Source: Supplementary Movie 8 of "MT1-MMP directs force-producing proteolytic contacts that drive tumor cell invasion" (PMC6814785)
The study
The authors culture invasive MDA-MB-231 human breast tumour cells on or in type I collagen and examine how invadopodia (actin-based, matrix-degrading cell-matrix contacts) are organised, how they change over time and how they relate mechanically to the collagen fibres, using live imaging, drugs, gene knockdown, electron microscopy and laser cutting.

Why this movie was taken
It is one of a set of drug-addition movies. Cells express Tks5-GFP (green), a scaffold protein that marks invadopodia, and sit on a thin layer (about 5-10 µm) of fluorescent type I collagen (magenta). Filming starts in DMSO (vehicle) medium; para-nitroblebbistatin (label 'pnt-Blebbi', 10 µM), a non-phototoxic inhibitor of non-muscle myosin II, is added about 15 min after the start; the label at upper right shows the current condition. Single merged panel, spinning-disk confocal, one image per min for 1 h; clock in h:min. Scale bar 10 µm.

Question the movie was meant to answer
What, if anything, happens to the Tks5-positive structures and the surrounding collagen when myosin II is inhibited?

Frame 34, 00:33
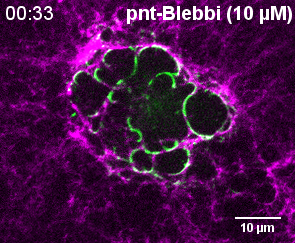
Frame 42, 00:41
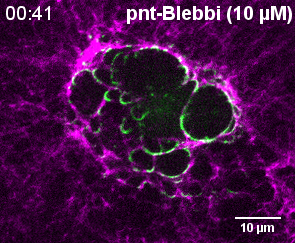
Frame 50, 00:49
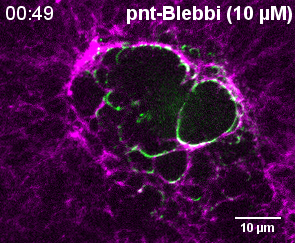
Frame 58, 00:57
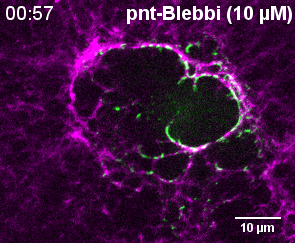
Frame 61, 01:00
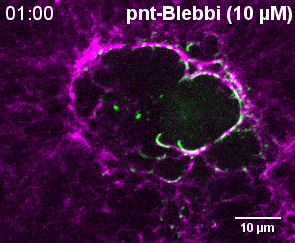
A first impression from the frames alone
The severed strand curls tighter in its original sense instead of straightening. Seen: after the wall parts, the Tks5-rich remnant stays concave toward the former ring. By 00:58-01:00 its end has become a much tighter hook of the same sense, and a second, smaller spur beside it curves the same way. Inference: a straight fibre held in a bend by pushing should unbend when cut free, if it is elastic. Tightening instead suggests a continuing active bend, perhaps actin assembling on the concave face, or a built-in strain difference across the strand after one-sided proteolysis. This argues against simple elastic straightening but does not exclude release of pre-stressed layers. Myosin II is inhibited, which makes contractile curling less likely.

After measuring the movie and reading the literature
One freed collagen strand curls up; most do not
After a collagen strand pushed by a tumour cell came loose, the end coated with the invasion protein Tks5 curled tighter while its base straightened, but this same-way tightening was seen in only one of eight loose ends followed, and what drives it was not tested.

The cause of this curling cannot be settled here: actin was not imaged, and no loose Tks5-bearing strand turned up in the sampled CK-666 frames.

Invasive breast cancer cells push collagen into rings with an actin layer marked by Tks5. When a ring wall breaks, the paper describes viscoelastic relaxation (Fig. 2).

The hook is real. From 00:55 to 01:00 the Tks5 arc at the loose end keeps a length near 5 µm while its turning grows from 92 to 155 degrees and its radius falls from 3.0 to 1.7 µm. Collagen shows the same bend, and the field is steady. Tilting out of focus would shorten the strand, and it does not.

Three corrections follow. The base of the strand straightens; only the Tks5-covered end tightens. The second spur has no collagen above its flank, so it is not a second cut strand. And a gap in the wall is visible 8-10 minutes before the hook forms, though faint material still led from the tip until about 00:57, so when the end became free is unclear.

How general is it? Of eight loose ends followed in four movies, one tightens in its original sense: this one. The other stump of the same wall retracts without curling. Three laser-cut ends straighten or recoil. A Movie 2 end carries a small Tks5 loop, seen but not measured. The two loose strands in Movie 7 do something different: they bend the opposite way. One goes from -229 to +157 degrees within four minutes and later back to -249; the other flips from +88 to -66 in one minute and stays so.

Pure relaxation to straight explains neither the hook nor a held opposite bend. An actin coat that keeps bending the strand would, and the paper's model, with force rising with curvature and tension opposing it, allows that (Fig. 9). But passive sweeping by the moving cell surface, with the tip lagging, explains nearly as much, including the one-minute flip. I favour the active reading only slightly.

The paper prints these strands, unmarked, in Supp. Fig. 7c,d, and the passages read do not discuss them. The nearest other work opened describes cell edges coiling around fibres, not loose fibres curling. What is left as new is small: one tightening end and two reversing strands. Fast imaging of actin and collagen after laser cuts, with and without acute Arp2/3 block, would decide it.

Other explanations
1. Passive sweep: the moving cell surface pushes the strand while its tip lags, drags, or stays tethered out of plane (about 40%). For: the strand is moving left and down; early bending occurs while faint material leads from the tip; Movie 7 strand B's one-minute flip looks like being swept over. Against: nothing decisive; the tightest hook comes after the faint material fades.
2. Built-in strain from one-sided proteolysis or pre-stressed layers (about 10%). For: allows same-sense curling. Against: cannot alone give Movie 7's reversals, though those are other strands; the myosin drug does not bear on it.
3. Tilt or projection (about 5%). Against: conserved traced length in both channels. Single plane, so not fully excluded.
Simple elastic straightening: contradicted for this end in frames 57-61, but fits its base and the laser cuts in Movie 4 (GM6001 right end 63, 45, 23, 12 deg over frames 10-14, then -32 and -24; mock left 100, 93, 76, 51, then 64 at frame 14, with shrinking trace; mock values 156 and 218 at frames 18 and 24 are failed traces; seen).

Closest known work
Nearest: PMC6814785 (source, opened in passages). Same: these strands, rupture recoil, actin-dependent displacement, self-bending model, and the frames themselves in Supp. Fig. 7. Left as new: a loose end that tightens in its original sense (1 strand), and two loose strands in Movie 7 that bend the opposite way. PMC7480108 (opened in passages): repeats the curvature-force model; no cut ends in the passages found. PMC10497540 (opened in passages): cell leading edges coil round suspended fibres; there the cell edge moves, not a freed fibre. PMC9253342 (search opening only): bent actin networks store force in podosomes. PMC9012751 and PMC12364889 (search openings only): linear podosomes on collagen.

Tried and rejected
Focal tilt as main cause: unlikely, length conserved. Field drift or focus-jump in the plane: shifts 0.1 px or less. Spur as second cut strand: rejected. Tks5 on the concave face: not resolvable. 'Loss of the last link triggers curling', held in my first draft: withdrawn, because a gap is visible 8-10 min earlier. 'Freed strands curl tighter' as a rule: rejected, 1 of 8. Arp2/3 test: no comparable strand in sampled CK-666 frames, so untested. Cytochalasin Movie 5 could not be opened (five-movie limit used).

